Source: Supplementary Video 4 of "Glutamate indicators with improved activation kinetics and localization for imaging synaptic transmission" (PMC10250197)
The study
The authors engineer variants of the fluorescent glutamate sensor iGluSnFR, test them in protein, cultured neurons and mouse cortex, and use them to image synaptic input in the whisker (vibrissa) sensory cortex.

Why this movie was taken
It is part of the imaging of inputs to cortical layer 4 (L4). L4 neurons of a Scnn1a-Tg3-Cre mouse carry the sensor iGluSnFR3.v857.GPI on their surface, including dendrites and spines; it brightens when it binds glutamate. The mouse is awake and head-fixed, and a whisker is deflected by brief air puffs (the text gives 5 Hz for spine recordings; the caption gives no rate). One grayscale panel, adaptive-optics two-photon, 365 µm below the pia, field 50 × 30 µm, no scale bar. Acquired at 130 Hz for 60 s, interpolated to 500 Hz and averaged 60-fold into one 1-s cycle, so this is not a single trial. The printed clock runs from 2 to 998 ms; puff times are not marked.

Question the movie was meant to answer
Does the glutamate signal on L4 dendrites and spines change during whisker stimulation, and if so where and when?

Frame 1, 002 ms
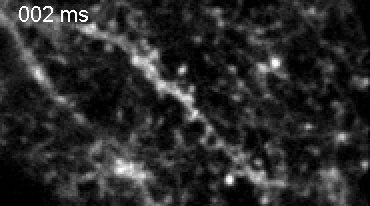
An L4 neuron in whisker cortex receives much of its sensory drive from thalamocortical axons, and more from neighbouring L4 cells, largely at synapses on spines and shafts. When a whisker moves, thalamic spikes follow within roughly 10–20 milliseconds (in awake mice, whisker thalamus neurons first fire about 15 ms after an air puff deflects the whisker [PMC11978071]), vesicles release glutamate into the cleft, and transporters and diffusion clear it within milliseconds. iGluSnFR3 on the dendrite's surface binds some of that glutamate and brightens, so it reports arriving input rather than the neuron's own firing. The experiment asks which sites receive glutamate in step with the puffs; averaging 60 cycles keeps input locked to that rhythm and dilutes the rest.

Here one dendrite runs obliquely through the plane, with short side protrusions that are probably spines and bright isolated spots beside it that could be spine heads whose necks are too thin or out of focus, or pieces of other labelled neurites. A second, smoother process crosses nearby, and the dimmer mesh around them is probably neurites of other labelled L4 cells. Their brightness combines sensor density, membrane in focus and bound glutamate, so a bright spot is not yet an active synapse. With puff times unmarked, this frame is a provisional reference, not a proven resting state.

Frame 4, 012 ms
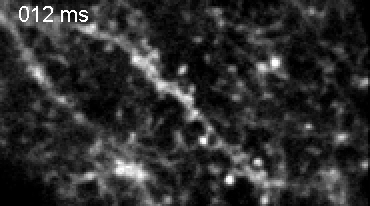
Two spines on the oblique dendrite are now receiving glutamate, probably from axon terminals driven by a whisker puff. The head on the short neck midway along the thinner stretch, and another about 8 µm farther along on the opposite side, are near baseline at 2–4 ms, brighter by 8 ms and almost twice as bright by 12 ms. Sites off this dendrite rise with them, including a neurite beside the brightest patch, an isolated spot beside the smoother process and a small spot near the brightest isolated head, so the volley reaches several labelled neurites at once. The adjoining shaft stays almost constant, which argues against a focus shift and suggests that glutamate is concentrated at these synapses rather than spreading along the dendrite.

Such a rise after averaging 60 cycles implies release that recurs at this phase. The spines could share one axon, or different axons could fire in the same thalamic or local L4 volley; the frames cannot tell which. Sampling every 8 ms or so, then interpolating, leaves their exact onset order unresolved. The brightest isolated head sits at the top of the display range from the first frame, so it cannot show whether it also receives glutamate.

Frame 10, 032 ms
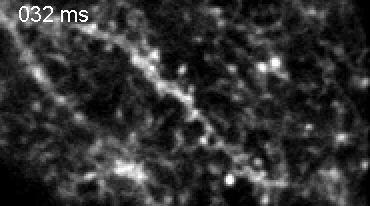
The early synapses are passing the end of their release while a late one begins. The farther spine peaks at about 14 ms and has lost roughly half its gain by 32 ms as glutamate unbinds from its sensor, probably because release has largely ended and diffusion and astrocytic transporters have emptied the cleft. The head on the short neck stays at the display ceiling from about 12 to 28 ms, so its true peak is hidden, and it still keeps most of its visible gain at 32 ms. The neighbouring shaft hardly changes, so glutamate has not visibly spread along it. A rise within a few milliseconds followed by a slower fall fits brief release read out by a sensor that lets go more slowly than the cleft clears; spike timing that varies across the 60 cycles would stretch the fall too.

Other sites follow a different course: the dimmer head of the bright pair off the dendrite gains signal by about 18–22 ms and keeps it, and a protrusion on the thicker stretch, flat until about 22 ms, brightens steeply by 32 ms. These could be later inputs, perhaps from local L4 axons, but their source is unknown. The surrounding mesh of neurites also brightens, by about a fifth, probably from many small inputs, some spillover and out-of-focus light.

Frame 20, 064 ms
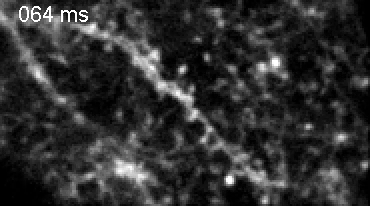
The first volley fades at the early spines while a third, later group of synapses receives glutamate. The head on the short neck is still well above the shaft at 32 ms, loses most of its excess by about 48–52 ms and then levels off, and the farther spine is back near baseline by about 58 ms. With the shaft beside them steady, this looks like the sensor releasing its last bound glutamate. A tail of tens of milliseconds probably reflects sensor unbinding and spike jitter more than glutamate lingering in the cleft.

The dimmer head of the bright pair falls from about 42 ms. The protrusion on the thicker stretch is brightest at about 42–48 ms and dimming by 64 ms, so its gain is a transient that lags the early spines by some 20–30 ms.

As it fades, one isolated spot beside the dendrite nearly doubles between about 42 and 52 ms and stays bright through 64 ms. A site on the dendrite itself, about 7 µm from the short-necked spine, brightens over the same time, as do several spots on neighbouring neurites. They are probably synapses receiving later input, perhaps from local L4 axons, though one cycle cannot exclude spontaneous release that averaging did not fully dilute.

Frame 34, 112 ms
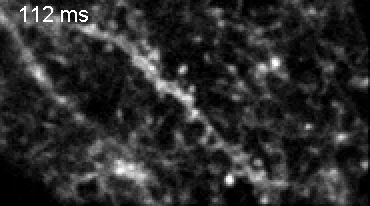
The dendrite is between volleys: no strong new synchronous input arrives, and the late transients end. The isolated spot, probably a spine head, is still bright at 64 ms, weaker by about 82 ms and barely above background by 112 ms, and the late site on the shaft dims with it. A rise and fall over a few tens of milliseconds fits glutamate binding and unbinding better than a lasting change in sensor or membrane. Its delay makes a direct thalamic spike from the same puff less likely, but without the puff time, local L4 input or incompletely averaged spontaneous release both remain possible.

The spine on the short neck dims slightly further toward shaft brightness, so its sensor is probably close to baseline. The farther early spine rises modestly by 100–112 ms while the shaft beside it does not, but so small a gain in one cycle could still be flicker. A few spots around the bright pair brighten weakly between about 72 and 98 ms. The rest of the shaft holds steady and the mesh has dimmed almost to its starting level. This quiet period would fit 5 Hz puffs, 200 ms apart, if that rate was used here.

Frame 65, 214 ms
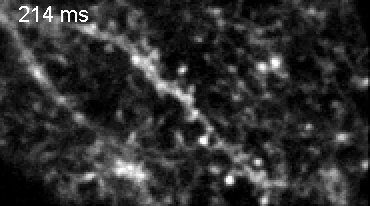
A second volley of glutamate has reached the dendrite, and the same two spines respond again. Both are near baseline by 198 ms, then by 214 ms the head on the short neck far outshines its shaft and the farther spine brightens clearly. They last rose at 8–14 ms, so the roughly 200 ms spacing supports 5 Hz puffs and makes chance spontaneous release a poor explanation. These synapses probably receive whisker-driven axons that recover enough between puffs to release again. Their neck and shaft barely change, so glutamate still looks confined to the heads.

The dimmer head of the bright pair is also raised by 214 ms, about 14 ms into the presumed cycle. My earlier suggestion that it receives a separate, later input is therefore weakened; it may join the same volley. The neurite beside the brightest patch, the isolated spot beside the smoother process and the small spot near the brightest isolated head respond again too.

One spot on the thicker stretch differs: it dims after the first volley, climbs slowly from about 112 ms, and makes roughly half of its total rise before the second volley arrives. Its axon may release at a low ongoing rate that is suppressed after a puff and then recovers, but that is a guess. Thalamic and local L4 axons remain indistinguishable.

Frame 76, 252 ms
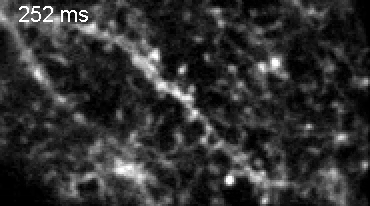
The two early spines are clearing their second glutamate transient while another site is still receiving or holding glutamate. The farther spine fades first, largely by about 228–234 ms; the head on the short neck stays bright to about 222–228 ms, then falls close to shaft brightness by 252 ms. That order matches the first cycle, so the difference probably belongs to the synapses, such as release amount, spike jitter or local clearance, rather than to chance. The dimmer head of the bright pair and the spot on the thicker stretch also decline.

The protrusion on the thicker stretch brightens as the others dim, clearly by 234–244 ms, and remains raised at 252 ms. It was also brighter at 32 ms, the equivalent phase of the presumed 200 ms cycle, which strengthens the case for a delayed, puff-locked input. Local L4 axons relaying the thalamic volley could supply it, as could longer-latency thalamic spikes; the delay alone cannot decide.

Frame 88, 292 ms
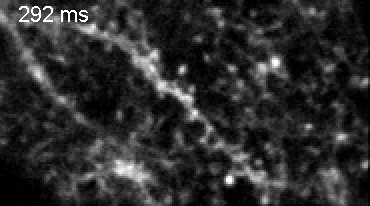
The dendrite returns to the quiet phase between volleys after a last group of synapses takes its turn. The isolated spot beside the dendrite, bright at 48–64 ms in the first cycle, brightens again by 252–258 ms and is fading by 288 ms; the site on the shaft about 7 µm from the short-necked spine peaks with it near 258 ms. Repetition at the same phase makes chance spontaneous release a poor explanation, so these inputs are probably locked to the puff, arriving about 40 ms after the early spines.

The protrusion on the thicker stretch stays bright to about 258–264 ms, then dims by 272 ms and remains lower. Its late gain was therefore a transient lasting tens of milliseconds, as it was in the first cycle, which fits delayed, puff-locked release better than a lasting change in sensor or membrane. The head on the short neck loses its small remaining excess by about 272 ms and then changes little, while most of the shaft holds steady.

The order, early spines, then the protrusion, then this group, would fit activity passing through successive axons, perhaps local L4 cells firing in turn, though no axon is visible here.

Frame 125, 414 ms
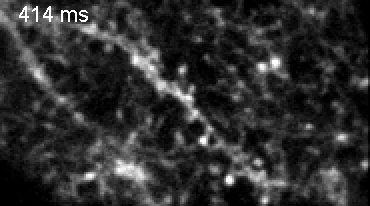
The dendrite is receiving its third glutamate volley, again through a select set of synapses. The head on the short neck stays near baseline from 292 to 394 ms, then far outshines its neck and shaft by 414 ms. The farther early spine first shows a weak, slow rise at about 320–335 ms, near the phase of its faint gain at 100–112 ms, which may be a small late input; it then responds to the volley, but with only about 60% of its earlier gain. A third response at the same spacing makes 5 Hz puffs very likely and shows that release at these synapses follows the rhythm repeatedly.

The dimmer head of the bright pair brightens toward its partner's level, so it most likely shares this volley. The spot on the thicker stretch again climbs slowly before the volley and then brightens with it. A site on the smoother process responds again, and the neurite beside the brightest patch responds more strongly than before. The main shaft stays nearly steady, so glutamate still looks local.

A weaker response at one spine beside a stronger one at another argues against a shared decline. Release that varies from puff to puff could cause both, since each volley averages a different set. If puffs ran continuously, synaptic depression would already be at steady state.

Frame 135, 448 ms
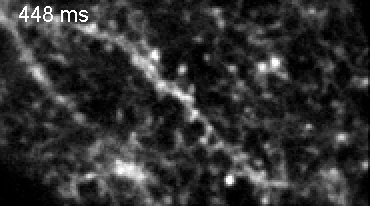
The third volley is clearing at the early spines while a different synapse takes its turn. The head on the short neck stays at the display ceiling to about 424–428 ms, then falls steadily but is still clearly above its shaft at 448 ms; the farther spine is back near baseline by then, and the spots on the thicker stretch and beside the brightest patch dim too.

The protrusion on the thicker stretch gains signal by 424–428 ms and stays bright through 448 ms, its third late rise at about this phase. Because it brightens as its neighbours dim, movement or a general brightness change is unlikely; delayed, puff-locked glutamate release fits better. Recurrent L4 axons remain candidates. A second thalamic volley as the whisker springs back looks less likely, because in the study's companion movie of thalamocortical boutons, averaged the same way, responding boutons peak about 16–32 ms into the cycle and none later. That is another field, so the source remains a guess.

A small spot between the dendrite and the bright pair nearly doubles by 434 ms, at a similar delay, and is probably another late input.

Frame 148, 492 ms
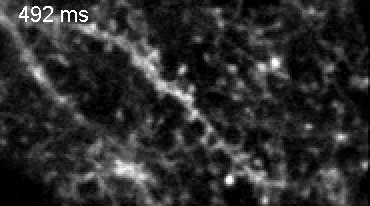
The dendrite is entering its third quiet phase after its latest synapses have their turn. The isolated spot beside the dendrite rises modestly by 448–458 ms, and the site on the shaft about 7 µm from the short-necked spine peaks near 462 ms, the same late phase as in both earlier cycles; both are fading by 492 ms.

The protrusion on the thicker stretch stays bright to about 454 ms, then fades in steps and stands little above its shaft by 492 ms. This third late transient ends at roughly the same phase as the second, so the delay looks like a stable property of this input. A fall over tens of milliseconds probably combines sensor unbinding with spike times that vary from puff to puff, and needs no lingering glutamate in the cleft.

The head on the short neck gives up its remaining excess by about 468 ms and then holds near shaft brightness, while the rest of the shaft and the isolated head beside it change little. Release and clearance therefore still appear local to individual synapses.

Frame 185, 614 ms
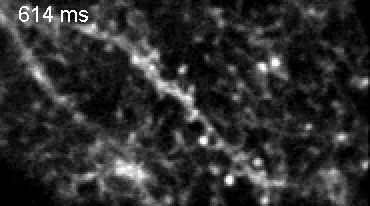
A fourth volley of glutamate has reached the dendrite after a quiet interval. From 492 to 594 ms the head on the short neck stays near shaft brightness and the farther early spine shows only small fluctuations; by 614 ms both are bright, again about 200 ms after their last response. Their return to a similar baseline before each volley means that glutamate clearance and sensor unbinding largely finish between presumed puffs, so signal does not build up from one to the next.

The dimmer head of the bright pair brightens again. A small off-shaft spot near the brightest isolated head roughly doubles, as in each earlier volley, and is probably another spine sharing this input. The spot on the thicker stretch is the exception to a flat baseline: it climbs slowly through the quiet interval again and gains a little more with the volley. The neck and adjoining shaft change little, so input remains selective and local.

Averaging hides whether each synapse releases modestly on most puffs or strongly on only some, so reliable timing here does not prove reliable release on every puff.

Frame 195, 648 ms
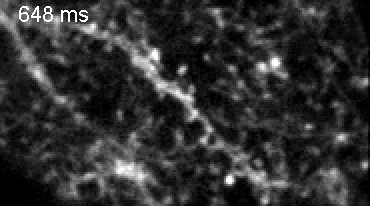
The dendrite's input is passing from early synapses to the late one for a fourth time. The head on the short neck stays bright to about 632–634 ms, then sheds much of its glutamate signal but is still clearly above shaft brightness at 648 ms. The farther early spine is already dimmer by 622 ms and back near baseline by 648 ms, and the dimmer head of the bright pair declines too. Meanwhile the protrusion on the thicker stretch brightens by 632 ms and stays high at 648 ms. The four volleys average different sets of puffs, so each repeat is separate evidence that this order is locked to the stimulus.

The late site lies about 13 µm from the short-necked spine, so one stretch of dendrite receives staggered input. That could prolong its depolarization, since excitatory potentials typically outlast release, but the sensor does not report voltage. The small spot between the dendrite and the bright pair brightens by more than half at the same delay, probably another late input. A local L4 relay would fit these delays, but the frames do not show the source.

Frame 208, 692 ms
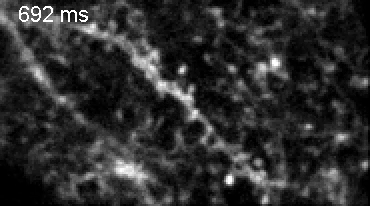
The dendrite is returning to its fourth quiet phase as its latest synapses lose their glutamate signal and no new strong volley arrives. The isolated spot beside the dendrite and the site on the shaft about 7 µm from the short-necked spine brighten by about 652–658 ms, their fourth rise at this late phase, and then fade. The protrusion on the thicker stretch stays bright to about 654 ms, dims gradually through 682 ms and stands only a little above its shaft by 692 ms. So gradual a fall is expected if release has stopped on most puffs and the averaged signal is trailing off through sensor unbinding and puff-to-puff spike jitter.

The head on the short neck loses its last excess by about 674 ms, while the rest of the shaft and the isolated head beside it hold fairly steady, so clearance still looks synapse by synapse.

The farther early spine brightens slightly by 688–692 ms, near the phase of its faint gains in the first and second cycles, while the shaft beside it does not. That recurrence hints at weak later input.

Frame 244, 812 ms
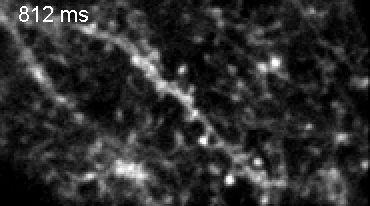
A fifth glutamate volley has reached the dendrite, through the same early synapses. From 692 to 792 ms the short-necked head stays near shaft brightness. The farther early spine rises weakly at about 700–715 ms, to roughly a third of its volley response, then dims again; the shaft beside it stays level, so a small late input to this spine is likely. By 812 ms both stand out sharply, so the 200 ms rhythm holds through all five presumed puff phases of the averaged second.

The dimmer head of the bright pair brightens again, as does the site beside the brightest patch. The small off-shaft spot near the brightest isolated head gains strongly, as at 614 ms, so it probably shares this input. The spot on the thicker stretch again climbs slowly before the volley and rises further with it.

The shaft, under 2 µm from the short-necked head, barely brightens. Its neck cannot be the barrier, because this glutamate is outside the cell; dilution in the extracellular space and astrocytic uptake, which is known to restrict spread from the cleft [PMC7884476], probably keep concentrations at the shaft too low for the sensor to show.

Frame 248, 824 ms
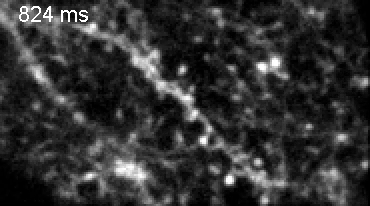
The fifth volley is at its height, and its synapses are separating in time. The short-necked head is at the display ceiling throughout, so its true peak and any change in binding are hidden. The farther early spine is already dimmer by 822–824 ms, its usual early fade. The dimmer head of the bright pair keeps gaining and reaches its partner's display level by 818–824 ms.

That head also gained until about 18–22 ms in the first cycle, so it probably does lag the farther spine by several milliseconds within the same volley. Later-firing axons, spikes more scattered across puffs, or slower local clearance could each explain it; samples about 8 ms apart cannot separate them.

The thin process beside the pair also brightens, as it has at about this phase in every cycle, so glutamate probably reaches it as well. The isolated spot beside the smoother process gains slowly too. The main shaft near the short-necked head changes only slightly.

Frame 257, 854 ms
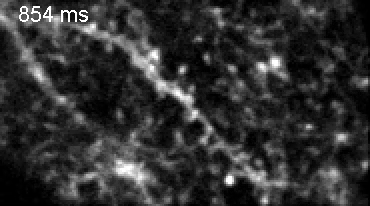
The dendrite's input passes from early synapses to the late one for a fifth time. The short-necked head stays bright to about 828 ms, then loses its glutamate signal steeply by 842 ms and nears shaft brightness by 854 ms. The farther early spine has mostly faded by 834 ms. The dimmer head of the bright pair and the spots on the thicker and smoother processes decline too. The protrusion on the thicker stretch gains signal by 828–834 ms and holds it through 854 ms, so its delayed input has followed every presumed puff phase. Opposite changes a few micrometres apart on one dendrite favour separate release sites over movement.

The isolated spot beside the dendrite brightens by 848–854 ms, and the site on the shaft about 7 µm from the short-necked spine rises with it. Both have now done so in all five cycles, about 40 ms after the early spines, so their input is puff-locked despite its long delay. Local L4 axons are plausible, since such late peaks are absent from the study's companion movie of thalamocortical boutons, but the source is not visible.

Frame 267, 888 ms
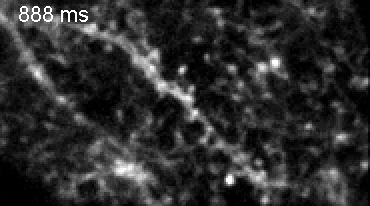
The dendrite enters its fifth quiet phase as the last glutamate unbinds from the sensor on its late synapses. The protrusion on the thicker stretch is still bright at about 862–864 ms, then dims by 872 ms and stands only modestly above its shaft by 888 ms. Its late transient has now ended at a similar phase in all five presumed cycles, so the delay is probably a stable feature of this input, whichever axons supply it. The isolated spot beside the dendrite and the late site on the shaft lose much of their gain over the same time.

The small spot between the dendrite and the bright pair gains a second peak near 874 ms, after its first near 834 ms. It brightened twice in the third cycle too, so it probably receives both a late and a still later input.

The short-necked head stays near shaft brightness, with no sign of new release, and the farther early spine has not clearly risen yet.

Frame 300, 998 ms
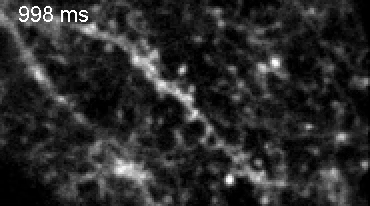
The dendrite stays in its fifth quiet phase, with no strong synchronous glutamate release reaching it before the averaged cycle closes. The short-necked head gives up at most a slight residue by about 924 ms and then holds near shaft brightness. The farther early spine rises weakly once more, peaking near 914 ms, then dims; a small gain at this phase in every cycle makes a weak, late, puff-locked input likely. The late protrusion shows no second rise, and the small spots between the dendrite and the bright pair dim as their sensor loses bound glutamate.

The spot on the thicker stretch again climbs slowly, from about 914 ms to the end. This frame leads back into 2 ms, so the first frame, which I called provisional, now looks like a genuine between-volley state for most sites, though this spot is already raised there.

Across the averaged second, the movie supports repeated, probably 5 Hz, input: brief early rises at selected spines, staggered later rises at other sites, a modest brightening of the surrounding mesh and little change along most of the shaft. It cannot identify the axons or show how reliably each puff evokes release.

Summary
L4 neurons in whisker cortex receive glutamate from thalamic axons and from other L4 cells. The sensor on this dendrite's surface brightens where glutamate arrives, so it reports input rather than the neuron's own spikes. In the averaged second, two spines brightened together five times, at about 12, 214, 414, 614 and 812 ms. The short-necked head reached the display ceiling for roughly 15–20 ms each time, hiding its true peak, and lost most of its visible signal by about 50 ms into the cycle; the farther spine faded sooner. The dimmer head of the bright pair rose more slowly. As these declined, a protrusion on the thicker stretch brightened, peaking about 40 ms into each cycle. An isolated spot beside the dendrite and a site on the shaft followed, peaking at about 52–62 ms in all five cycles. Most of the shaft stayed steady, while the surrounding mesh of neurites brightened by about a fifth. Between volleys most responding sites returned close to baseline, so glutamate signal did not build up. Diffusion and transporters probably clear each cleft quickly, while sensor unbinding and spike jitter probably stretch the averaged decay.

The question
Yes for a rhythmic change, with strong evidence; only partly for its cause. Glutamate signal rises at selected sites every 200 ms, as expected for 5 Hz puffs. The frames at 214 and 812 ms show the early spines bright, against 2 and 998 ms when they are dim; 448 ms shows the late protrusion bright, and 258 and 854 ms the still later isolated spot. The shaft beside the early spines changes little and the field does not shift sideways, so a general brightness change or movement is unlikely. Because puff times are unmarked and no unstimulated period is shown, the movie cannot give latency from the puff or prove that the puffs caused the rises. Nor can it identify the axons or show reliability on single puffs.

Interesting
First, input is staggered along one dendrite: the protrusion peaks roughly 25–30 ms after the early spines and about 13 µm away, and a shaft site between them later still. In the study's companion movie of thalamocortical boutons, responding boutons peak only at about 16–32 ms, which favours a local L4 relay over a second thalamic volley. The delays are well supported, the source a guess from another field. Silencing L4 firing, or imaging labelled thalamic and L4 axons beside the dendrite, would test it.

Second, glutamate signal rises at the short-necked head while shaft under 2 µm away barely changes. Dilution and uptake probably limit spillover. I am fairly confident of the localization, though resolution and display saturation limit it. Partly blocking transporters should widen the signal if uptake matters.

Third, some sites carry slow signals between volleys. The farther spine rises weakly about 100–130 ms into every cycle, and a spot on the thicker stretch dims after each volley, then climbs for some 80 ms before the next. Rebound firing and recovery from inhibition of an ongoing input are guesses. My confidence is high that both recur, low about cause. Changing the puff interval would show whether they follow the last puff or the rhythm.

